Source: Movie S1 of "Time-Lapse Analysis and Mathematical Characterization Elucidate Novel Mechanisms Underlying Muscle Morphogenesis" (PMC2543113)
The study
The authors film and measure fast-twitch muscle cells in zebrafish embryos to describe how the early myotome, the muscle-forming part of each somite, is built, and test what the basement membrane protein laminin does in it.

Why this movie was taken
It is part of the basic description of cell behaviour, with all cells outlined. A living embryo, with no mutation or treatment mentioned, is stained with BODIPY-Ceramide (grey/white), a fluorescent lipid dye that outlines cells. Confocal time-lapse, single panel, side view, anterior left; the related figure gives dorsal up, a single focal plane and an embryo of about 22 somites. Four cells were tracked and coloured in afterwards (purple, orange, blue, green); these colours only identify cells and are not fluorescent markers. No clock or scale bar is visible in the frames supplied. The related figure shows time points from 0 to 208 min, but the movie's frame interval is not stated.

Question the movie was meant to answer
How do the shapes and positions of individual fast muscle cells, relative to their neighbours and the somite boundaries, change over time, if at all?

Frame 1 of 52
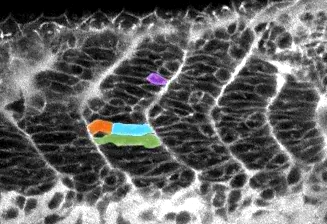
This zebrafish embryo is turning its somites into muscle segments. Each early myotome holds fast muscle precursors between two somite boundaries, where extracellular matrix, including laminin and fibronectin, anchors the cells and later forms the myotendinous junction. From other work, fast precursors start short, elongate along the anterior-posterior axis until they meet both boundaries, and fuse into multinucleate fibres, while slow muscle cells migrate outward past them. The movie asks how individual cells accomplish this: whether they lengthen in place, slide between neighbours or change contacts. BODIPY-Ceramide outlines the cells and makes the boundaries stand out.

The myotomes are already segmented and bent into chevrons pointing anteriorly, but elongation within them is uneven, with rounded and short cells lying among long ones. The four tracked cells, all in one somite, sample this range. In the dorsal half, a short, tapered cell touches the posterior boundary while its anterior end lies inside the somite. Ventrally, a short cell at the anterior boundary abuts a longer one reaching the posterior boundary, so two cells share one row. The cell just below them already spans the somite. A single focal plane may, however, cut off the ends of tilted cells.

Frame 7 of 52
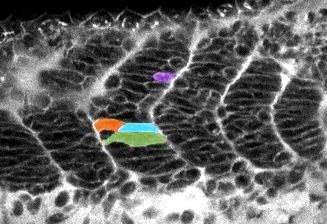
The two short cells sharing a row have begun to slide past each other, the first sign that short precursors lengthen by intercalating. Their contact was blunt and nearly perpendicular to the body axis. It turned oblique early in the interval and has stayed so. The anterior cell, still on the anterior boundary, has extended its dorsal edge posteriorly over its partner, whose anterior tip now wedges beneath it. The anterior cell is longer, while the posterior cell keeps its length and its hold on the posterior boundary. Because the somite has not widened measurably, the lengthening comes from overlap between the cells, probably driven by actin-based protrusion at their free ends, though a slight focal shift could tilt the contact too.

The spanning cell below keeps both boundary contacts, but its anterior end has narrowed beside a small untracked cell profile, so attached cells still change shape. The dorsal short cell remains posteriorly attached without clear net lengthening, so elongation is not synchronous.

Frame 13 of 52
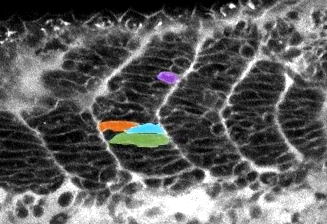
Intercalation between the two short precursors is continuing, but with a setback: their oblique contact swings back to nearly perpendicular around frame 9, almost erasing the overlap, before tilting again. Most of the gain comes in the second half of this interval, so the sliding advances and retreats rather than moving smoothly. By its end the anterior cell has lengthened by about a third and flattened, and its free end tapers posteriorly over its partner. It still holds the anterior boundary, so it grows from one anchored end. The posterior cell is at most slightly shorter and keeps its posterior attachment, but its dorsal anterior corner has gone, leaving a wedge beneath the advancing cell. Their overlap has roughly doubled while the somite stayed about equally wide. Protrusion by the anterior cell probably drives the sliding, with the posterior cell yielding, though forces cannot be seen here and small changes in depth could add to the swings.

The spanning cell has lost its thin anterior tail and become blunter and slightly shorter, still reaching both boundaries; its reshaping therefore is not simple elongation. The dorsal cell remains posteriorly attached and short, so boundary contact alone does not immediately trigger lengthening.

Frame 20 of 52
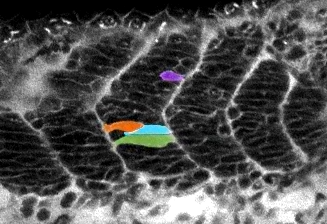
The posterior partner of the intercalating pair is now extending, so intercalation isn't driven only by the anterior cell as I suggested earlier. For most of this interval the pair gained no ground: their contact swung back and forth, and at frame 16 it was again almost perpendicular with the overlap nearly gone. Meanwhile the posterior cell's profile shortened by about a tenth. Only at the end did that cell extend a thin ventral tongue anteriorly beneath its partner, making it about a quarter longer than just before and about 15% longer than at the start of the interval, while it stayed attached to the posterior boundary. The anterior cell gained little length and kept its boundary attachment, and its free end became rounder. The somite did not widen measurably, so it did not stretch the cell. The tongue is probably an actin-based protrusion, but a late change in depth could also reveal it.

The spanning cell still reaches both boundaries, its anterior end repeatedly narrowing and blunting. The dorsal cell is slimmer, with a narrowed posterior attachment but little clear lengthening. Around the chevron apex, the rounded profiles seen earlier have become scarce and long ones predominate; those cells may have elongated or moved out of the plane, and fainter outlines may hide some.

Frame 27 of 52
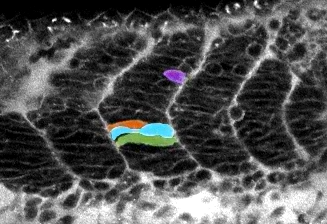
The posterior partner has crossed the somite by growing beneath its neighbour to the anterior boundary, so one short precursor now spans the segment. Its ventral tongue made the crossing abruptly early in the interval, lengthening the cell by about 40%, and the cell has touched both boundaries since. The somite kept its width, so the cell was not stretched by it. Further change is mostly in shape: its anterior end broadened against the boundary while its middle thinned, leaving a dumbbell profile. This fits the capture of a cell end by boundary matrix, probably through integrin and laminin adhesion, though neither molecule is visible.

The tongue took over space that had held an untracked profile beneath the anterior cell. That neighbour may have been displaced, or part of the crossing cell may already have lain there, partly out of focus, making the advance look faster.

The anterior partner stays anchored and equally long, but slimmer. The ventral spanning cell keeps both contacts, and the dorsal cell remains short.

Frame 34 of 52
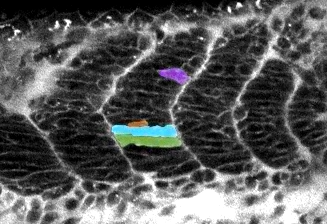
The two former row-mates are exchanging space: the posterior partner has become a full-length, thicker cell, while the anterior one has largely gone from the imaged plane. The anterior cell touched its boundary for most of the interval and around frame 30 briefly stretched thin and further posteriorly over its partner. Its profile then abruptly lost boundary contact at frame 32 and shrank to about half its original length, lying dorsal to its neighbour in mid-somite. In the same step the newly spanning cell's profile grew by roughly 30%, filling the vacated space, while the surrounding muscle cells showed no comparable jump. The exchange is therefore probably local, with the anterior cell displaced medially or laterally as its neighbour expands; it need not be true shortening, and it may still hold the boundary at another depth.

The newly spanning cell keeps both contacts and thickens at its waist, turning from a dumbbell into a nearly even column with blunt ends. Somite width is essentially unchanged, so this is filling out after elongation, not stretching. The ventral spanning cell also keeps a blunt, broad anterior contact, and the two now lie in parallel.

The dorsal cell fluctuates, then extends a tapered anterior tip while posteriorly attached, possibly beginning to elongate.

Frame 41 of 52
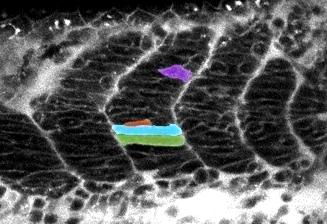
The cells that reached both boundaries are now holding a stable, full-length form, while shorter cells stay changeable, so spanning the segment appears to mark a switch from exploring to staying anchored. The former posterior partner and the ventral spanning cell keep both attachments and run in parallel. The partner's waist thins briefly where the displaced cell indents it, then evens out. Their lengths change by only a few percent and boundary spacing hardly changes. Adhesion to boundary matrix probably holds the ends in place.

The displaced anterior partner persists as a thin mid-somite sliver whose length fluctuates, longer late but touching neither boundary. Its failure to regain contact in this plane supports displacement in depth over a momentary focal shift.

The dorsal cell, still posteriorly attached, extends its anterior tip, blunts and tapers again, yet ends the interval about a tenth longer and with a larger profile; compared with frame 27 it is roughly 40% longer. This supports my suggestion that it was beginning to elongate, by repeated advance and partial retreat from one anchored end, without reaching the anterior boundary. Two somites posteriorly, a round cell at the anterior boundary fades from view late, reshaping or leaving the plane.

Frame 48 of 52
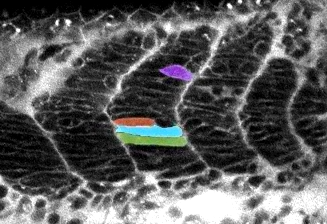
The anterior partner has not been squeezed out of the row: it returns as a thicker profile on the anterior boundary, so my reading of lasting displacement in depth was too strong. Over the first few frames it lengthens from a mid-somite sliver to about 60% of the somite's width, then holds that length and contact with a blunt posterior end. So fast a recovery, followed by a plateau, suggests that its attached body lay just outside the plane and came back through cell movement or a slight focal shift, rather than regrowing. It remains a short cell anchored at one end.

The newly spanning cell keeps both attachments but again deforms, thinning beneath the returned neighbour and denting beside an untracked cell behind it. Its ends therefore appear more fixed than its middle, which probably yields to crowding. The ventral spanning cell is essentially unchanged, and the dorsal cell stays posteriorly attached, its tip fluctuating without net lengthening.

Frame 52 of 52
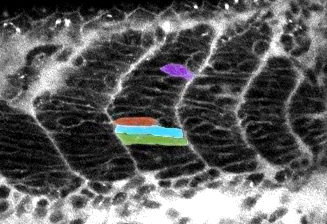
The myotome ends the movie with its tracked cells in the same arrangement, so boundary anchorage persists while cell shape stays adjustable. The newly spanning cell has largely lost the dorsal dent beside its untracked neighbour, mostly within the first frame or two, and keeps both boundary contacts. This quick recovery fits my earlier idea that crowding deforms its middle reversibly while adhesion fixes its ends, though forces and adhesion proteins remain unseen.

The anterior partner still holds the anterior boundary and covers about 60% of the somite's width, its posterior end changing only slightly. The ventral spanning cell is unchanged, and the dorsal cell narrows at its posterior attachment without further lengthening.

Overall, the four cells show that elongation is individual and unsynchronised. One of two short row-mates intercalated and reached both boundaries. Its partner and the dorsal cell each ended more than half again as long as they began, the partner gaining mostly early and the dorsal cell later, but both stopped short of the opposite boundary in this plane. No fusion was visible, and a single plane cannot show their full three-dimensional length.

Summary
Fast muscle precursors in this embryo build the early myotome by anchoring to somite boundaries, lengthening between neighbours and settling into parallel, boundary-spanning cells. Frame numbers serve as times because the interval is not stated; if the related figure's 208 min covers the whole movie, a frame would be about 4 min, but that is a guess. At frame 1, two short cells shared a row, each on one boundary. By frame 13 their blunt contact was oblique and the anterior cell was about 60% longer. The contact swung back almost to perpendicular around frames 9 and 16. The posterior cell then extended a tongue beneath its partner (frame 20) and spanned the somite from frame 22. It kept both contacts through frame 52, becoming more even in thickness. The anterior cell's profile shrank into mid-somite from frame 32 and regained boundary contact at frame 43, probably through movement in depth. The ventral cell spanned the somite in most frames.

The dorsal cell also lengthened, by roughly 60% overall and mostly between frames 27 and 41, through fluctuating advances. Boundary adhesion and actin-driven protrusion are likely mechanisms, but neither was imaged.

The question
The movie answers the question partly. Individual cells clearly change shape and neighbour relationships. Two cells arranged end to end (frame 1) overlap obliquely (frame 13) and then lie side by side, one spanning the somite (frame 22 onward). Boundary spacing changes by less than about 10% near this row, widening beside the apex and hardly at all just ventrally, too little to explain a cell lengthening by over half. Cells on both boundaries stay there while their middles deform (frames 27, 41 and 52). Lengthening is unsynchronised: the dorsal cell gains length later, from one attached end, without spanning.

A single plane cannot give full cell length, and the anterior cell's disappearance and return (frames 32–43) show this limit. Four cells cannot establish typical behaviour, and laminin's role is untested here.

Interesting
The posterior cell stalled, its profile even shortening by about a fifth as overlap advanced and retreated, before crossing within about two or three frames (20–22). This could mean that exploratory protrusion ends when a tip contacts boundary matrix and is captured. The sequence is fairly certain, its speed less so: the tongue filled space held by an untracked profile that may already have been part of the cell. Volumetric imaging of mosaic membrane and actin reporters, with and without laminin, would test it.

The anterior and newly spanning cells trade space. As one profile shrank (frames 31–32) the other thickened, and the reverse happened when it returned (frames 42–44), with no matching jump in surrounding muscle cells. The spanning cell's ends stayed put throughout, suggesting firm ends and a compliant middle. I am moderately confident of the shape changes, but not of the forces. Laser-cutting an attachment or removing a neighbour would test this.

Rounded, short profiles near the chevron apex of the tracked somite become scarcer, mostly by frame 24. They may elongate, or leave the plane as other cell types move through; in other work, slow muscle cells migrating laterally trigger fast-muscle elongation (PMC4852425). Confidence is low because these cells were untracked and outlines also grew fainter. Three-dimensional lineage tracing with fast and slow muscle reporters would distinguish these.

